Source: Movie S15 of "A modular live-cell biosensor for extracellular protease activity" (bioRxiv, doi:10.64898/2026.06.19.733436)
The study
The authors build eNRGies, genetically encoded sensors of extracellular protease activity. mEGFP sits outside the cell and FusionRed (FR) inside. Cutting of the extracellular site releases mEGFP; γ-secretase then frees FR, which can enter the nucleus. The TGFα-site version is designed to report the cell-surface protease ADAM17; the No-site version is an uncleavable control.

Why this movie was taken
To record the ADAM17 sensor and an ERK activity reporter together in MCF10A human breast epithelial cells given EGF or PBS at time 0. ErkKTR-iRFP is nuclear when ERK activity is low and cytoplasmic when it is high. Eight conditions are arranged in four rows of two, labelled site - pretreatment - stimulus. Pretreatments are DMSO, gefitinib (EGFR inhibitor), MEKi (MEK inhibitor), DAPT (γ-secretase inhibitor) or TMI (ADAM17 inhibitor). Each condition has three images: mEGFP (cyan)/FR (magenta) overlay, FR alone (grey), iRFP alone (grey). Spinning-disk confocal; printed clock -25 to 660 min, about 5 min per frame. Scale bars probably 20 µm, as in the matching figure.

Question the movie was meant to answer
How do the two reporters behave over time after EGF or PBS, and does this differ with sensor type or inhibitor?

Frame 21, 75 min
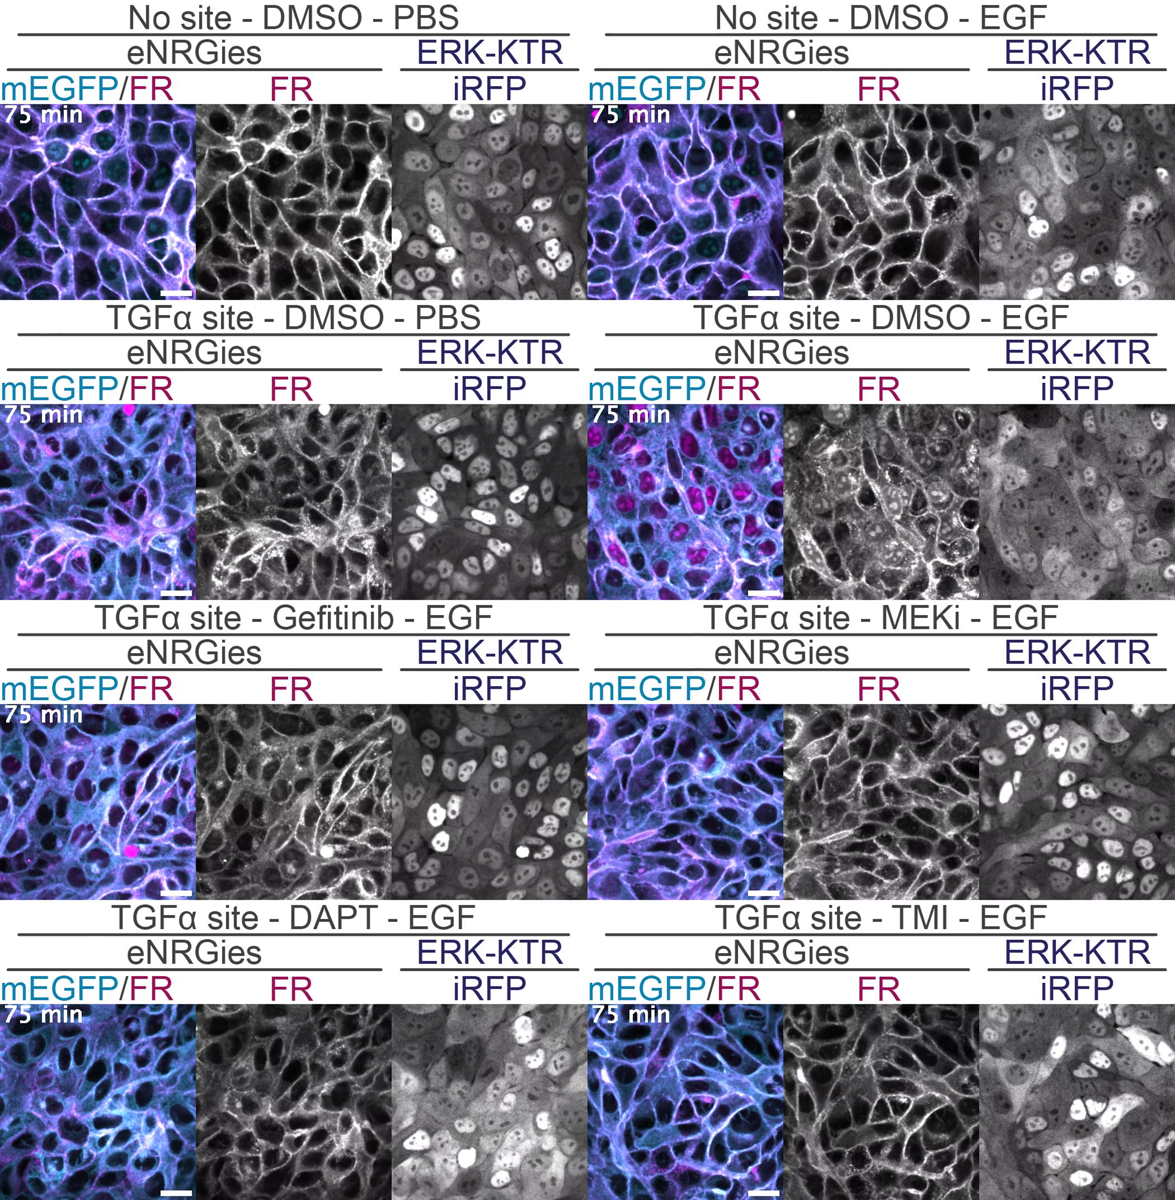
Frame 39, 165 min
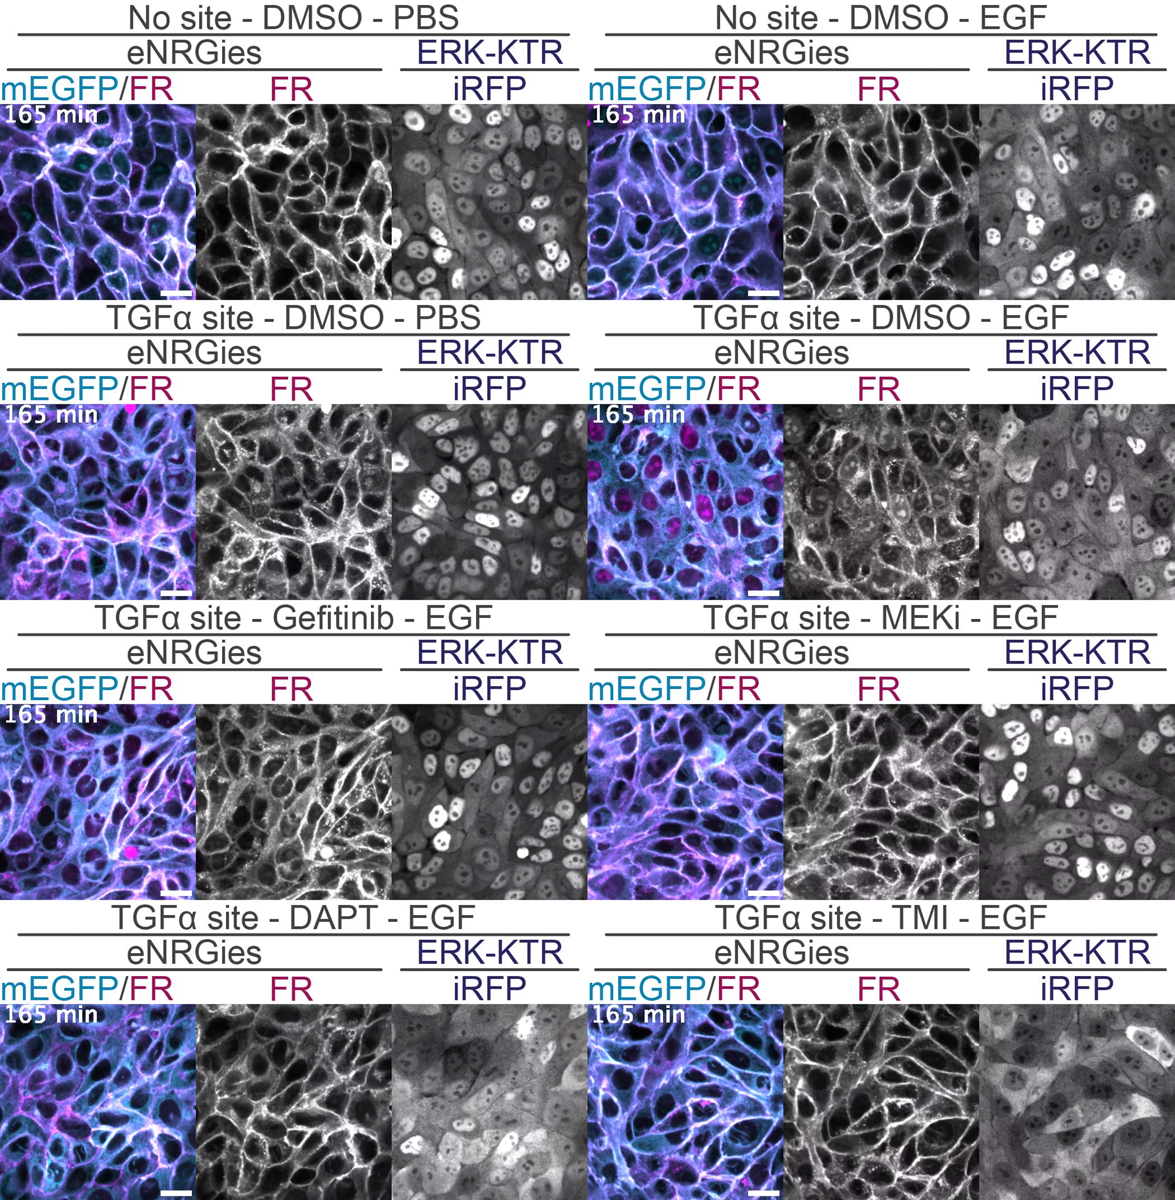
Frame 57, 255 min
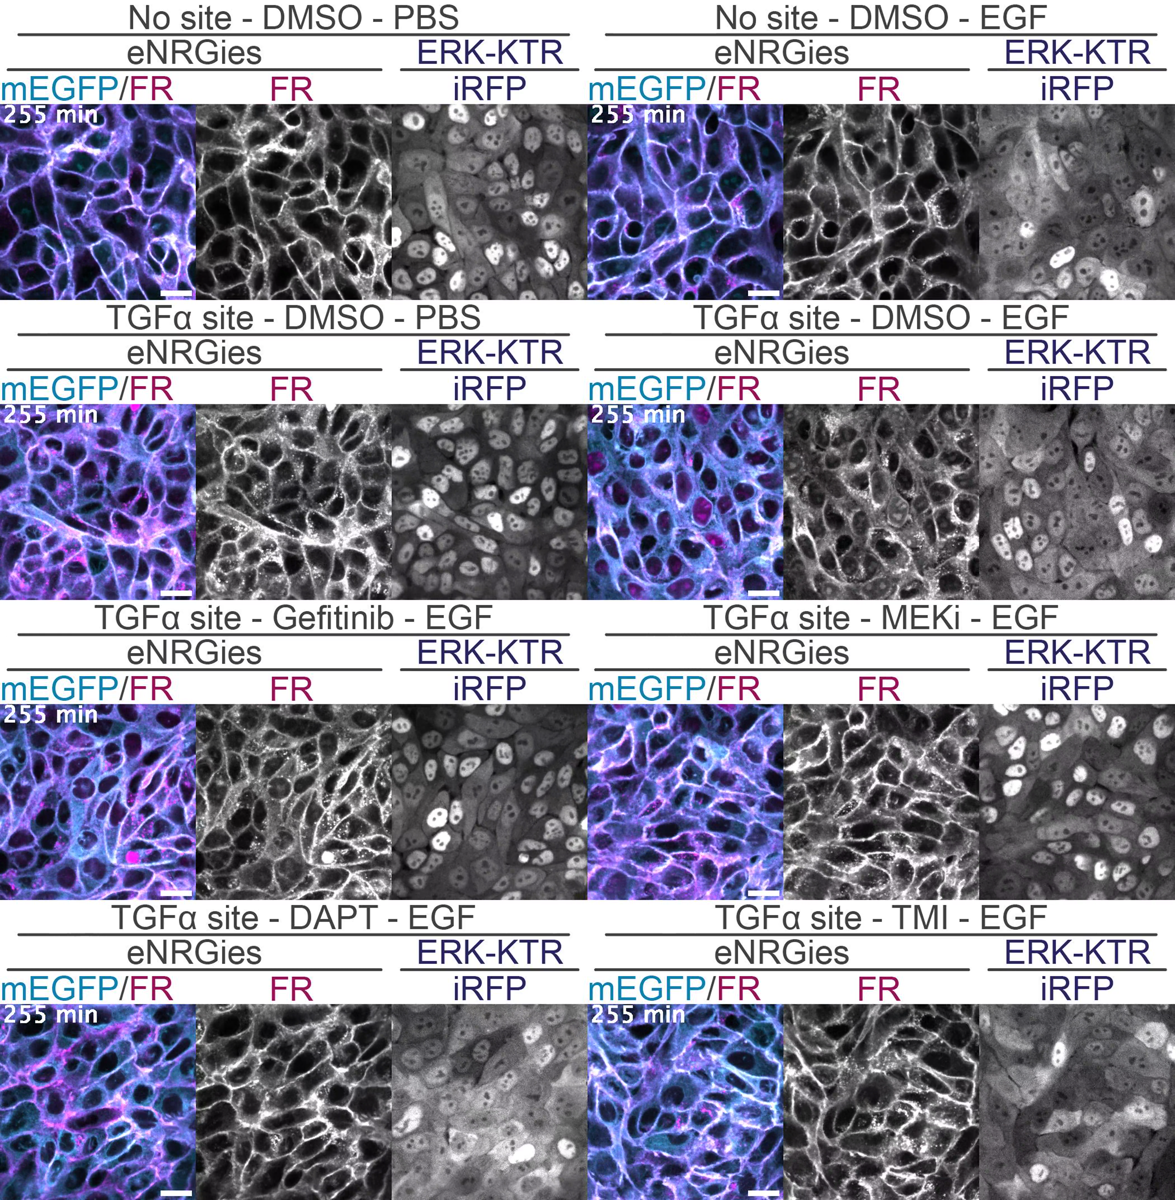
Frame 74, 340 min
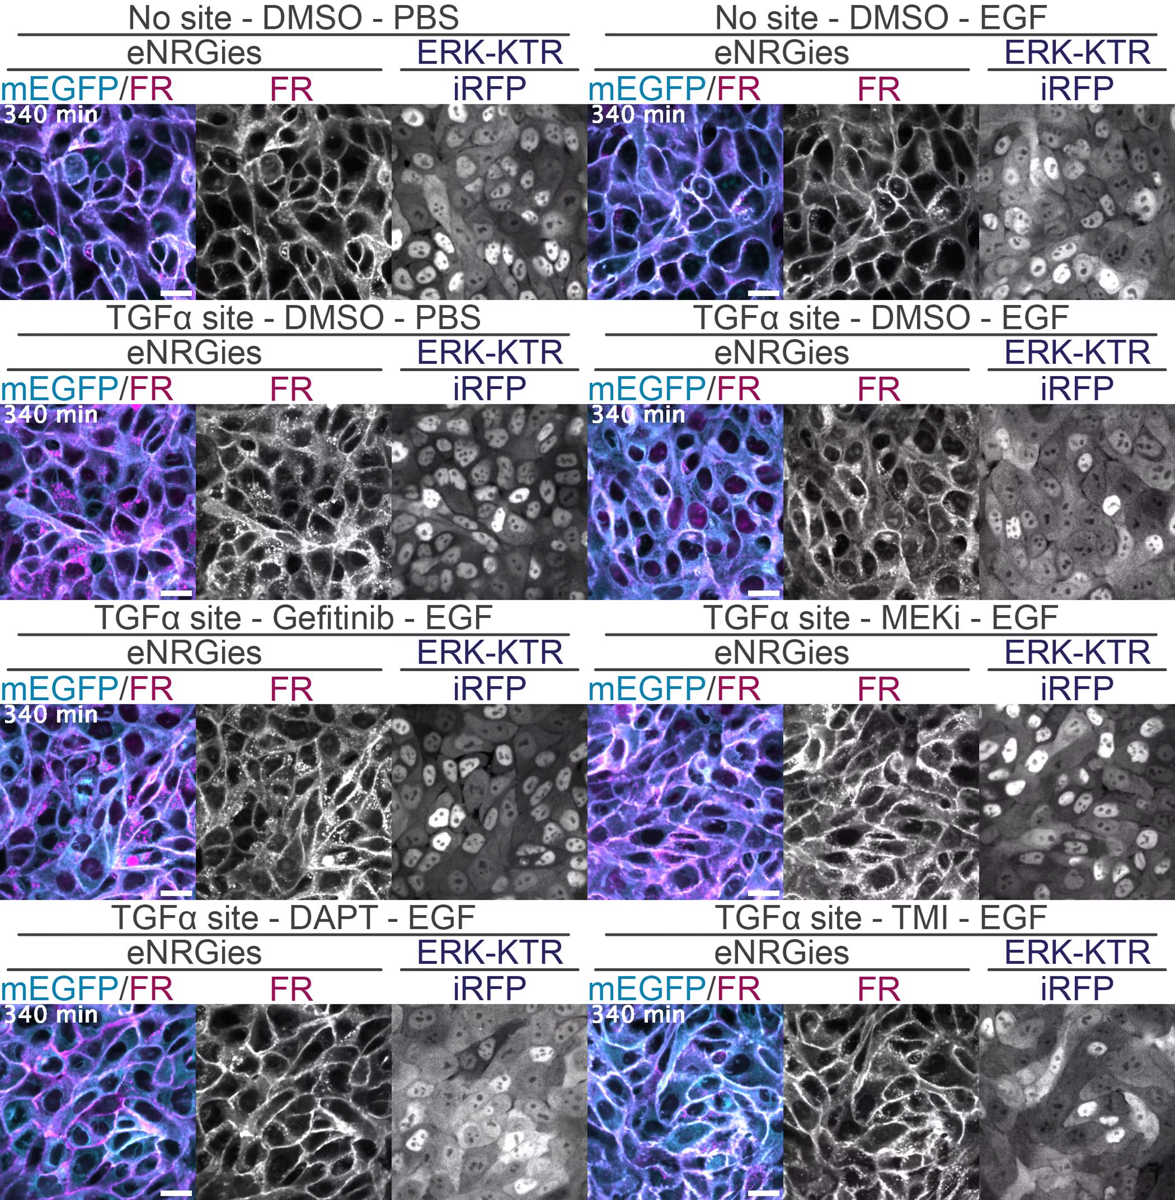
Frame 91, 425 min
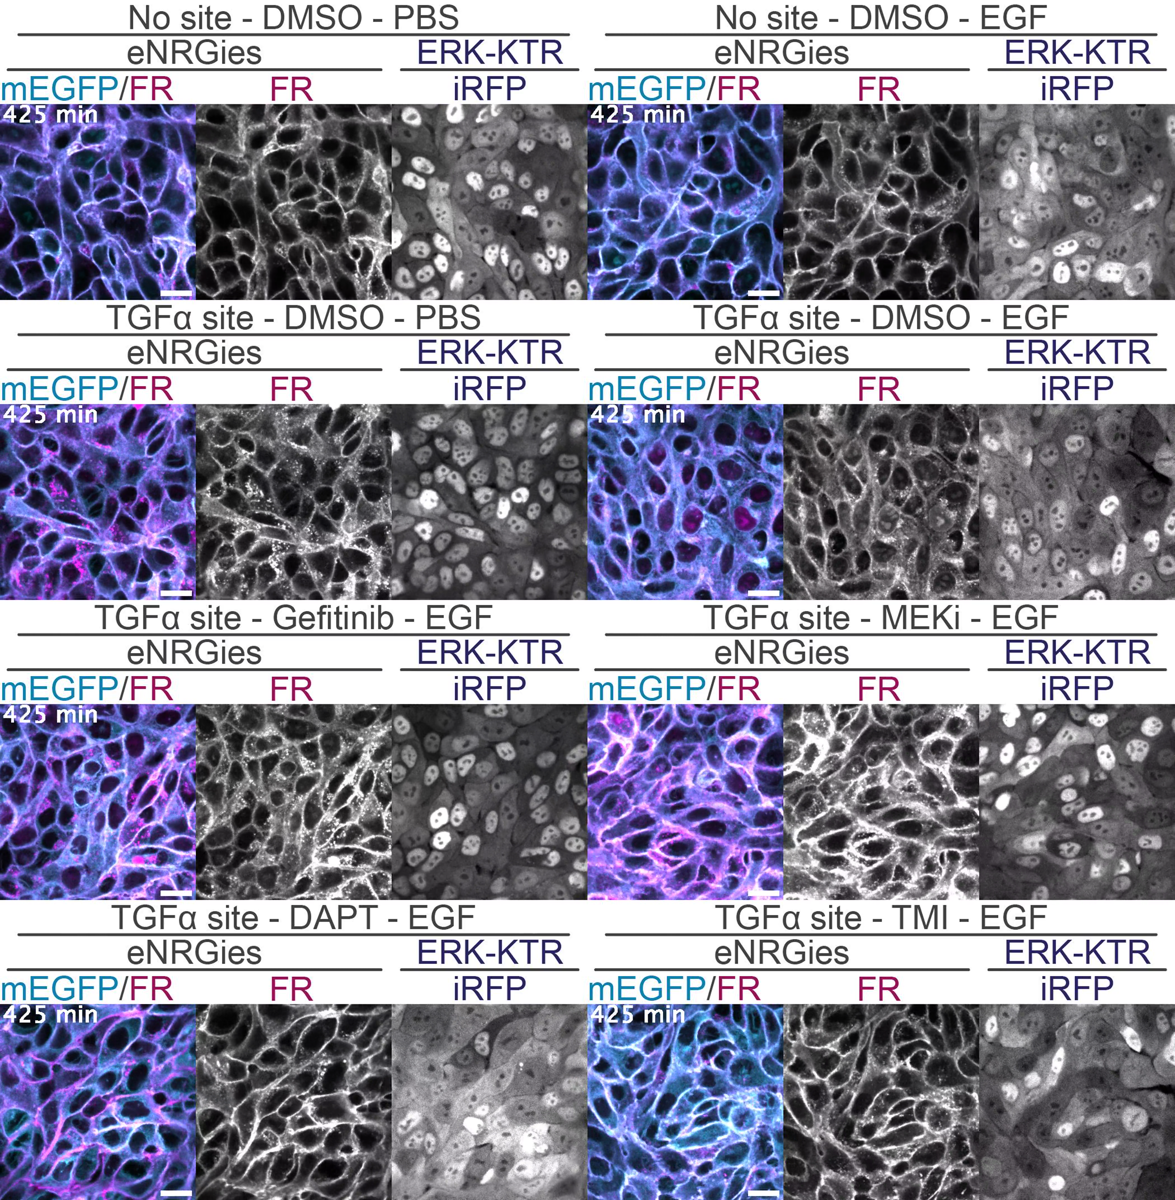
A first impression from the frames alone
The mEGFP/FR balance of apparently uncut sensor sorts with ERK state, like a tandem timer. Seen: MEKi borders become strongly FR-rich and gefitinib borders do so more weakly, while No-site EGF borders lose FR and become mEGFP-rich. TMI EGF borders gain both signals but stay mEGFP-rich. No-site cannot be cut and TMI should block cutting, so cleavage alone does not explain the sorting. Inference: EGF-ERK signalling may speed synthesis and turnover, leaving younger sensor with less mature FR, while EGFR or MEK block leaves older sensor. If so, the ratio reports sensor age as well as proteolysis. Established: tandem reporters with unequal maturation behave as timers. Field-to-field sensor level and overlay scaling are confounders.

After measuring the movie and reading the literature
Sensor colour tracks sensor type, not just ERK
In human breast cells the red-to-green balance of a protease sensor drifts toward red in all nine cleavable-sensor fields where cutting was inhibited or left unstimulated, with ERK on or off, and hardly moves in four uncuttable fields, so slow red-protein maturation on longer-lived sensor is a likelier but untested cause than ERK activity itself.

The deciding tests cannot be run here: no movie shows No-site cells with EGF plus MEK or EGFR inhibitor, and none uses a synthesis block or swapped fluorophores. Cause is therefore untested, and each condition is one field.

What is seen is real. The sensor carries mEGFP outside and FusionRed (FR) inside, so an uncut molecule might be expected to keep its colour. At cell borders in Movie S15, FR roughly doubles with MEK or EGFR inhibitor while mEGFP stays flat; TMI gains both; No-site with EGF loses FR. Saturated pixels, border threshold and frame scaling do not explain these time courses.

The rule proposed, that colour sorts with ERK, fails for the largest change, which is early. By 165 min, FR/mEGFP rises in 16/16 tiles in PBS, 14/14 in gefitinib, 16/16 in MEKi, 15/15 in DAPT and 16/16 in TMI, and in none of 16 in either No-site field or in stimulated TGFα EGF. ERK is on in TMI and DAPT and off in the other three. With S14, 9 of 9 such MCF10A fields redden, by medians of 0.32-1.57, against at most 0.12 in four No-site fields. The two DAPT fields are expected by design, since the cut sensor keeps its red stub; seven remain.

My inference is that basal cutting keeps this sensor short-lived, and that reduced cutting lets slow FR mature. The authors acknowledge slow FR maturation. Several results count against a simple version. A model gives too small a shift and predicts an mEGFP rise that gefitinib, MEKi and PBS lack. In HEK293T cells, TMI barely reddens in S12 (0.07), and fields being cut by PMA also redden, by 0.11-0.85. No-site and TGFα lines are different clones.

A smaller, late EGF effect stays open. No-site EGF falls 0.50 in 16/16 tiles, but PBS also falls, 0.12 in 11/16. Two PMA movies show no such split, and the per-cell link of KTR to colour in No-site EGF (-0.17) matches ERK-off fields (-0.15 to -0.18); TMI (-0.28) and TGFα EGF (-0.35) are only somewhat stronger.

The paper shows the drift in Fig. S10 images but plots only nuclear-to-membrane FR there and in Figs 5, 7, S9 and S11. Tandem timers and a two-colour neuregulin sensor are known. What remains is a modest caution: overlay colour in MCF10A cells may report sensor age as well as cutting.

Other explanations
1. ERK-driven synthesis or turnover (first reader): about 0.25 as a late added component. For: No-site EGF falls 0.50 (16/16 tiles) against 0.12 in PBS; TMI gains mEGFP, MEKi and gefitinib do not; authors suggest raised synthesis after PMA. Against: no No-site difference at 165 min despite a full KTR response; none with PMA (0 of 2 movies); one field each. Within-field per-cell rho of KTR C/N with FR/mEGFP: TGFα EGF -0.35, TMI -0.28, No-site EGF -0.17, but ERK-off PBS -0.18, gefitinib -0.15, No-site PBS -0.15, MEKi -0.03.
2. Residual shedding leaving red stubs in MEKi and gefitinib: about 0.2. Stubs should clear with gamma-secretase active, and TMI reddens too; not excluded if TMI block is incomplete.
3. Recovery from medium change or inhibitor addition 60 min before imaging, specific to the clone: about 0.15; No-site fields in the same medium stay flat, but are another clone.
4. Photobleaching of FR: may explain late FR loss in No-site and PBS; cannot produce FR gain.
5. Display scaling or clipping: rejected for time courses, not for levels between fields.
6. Red puncta: visible, but continuous borders also redden; not separately counted.

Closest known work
Nearest opened: PMC4725204 (TimerQuant, read in part): fast/slow fluorophore ratio rises with protein half-life and responds transiently to synthesis; same principle, but a deliberate timer in zebrafish. PMC4929465 (N-CISSOR, read in part): two-colour neuregulin-1 shedding sensor; ratio stable in DMSO over 1 h, PMA change blocked by GM6001; no maturation confound in the passages read. Left as new: only that this ADAM17 sensor pair drifts over hours in apparently uncut MCF10A fields. PMC12322884 (FusionRed chemistry, read in part) gave no usable half-time. PMC6548237, PMC4043113: abstracts only. Searches found no ERK-dependent timer drift in a shedding sensor.

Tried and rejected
Per-frame autocontrast; clipping; border threshold choice; ERK as sole sorter (TMI reddens with ERK on; PBS loses red with ERK off); medium change alone (No-site flat, though a different clone); per-cell KTR link (weak); pure lifetime model with constant synthesis (too small, wrong mEGFP); a cell-type-general rule (fails in HEK293T).

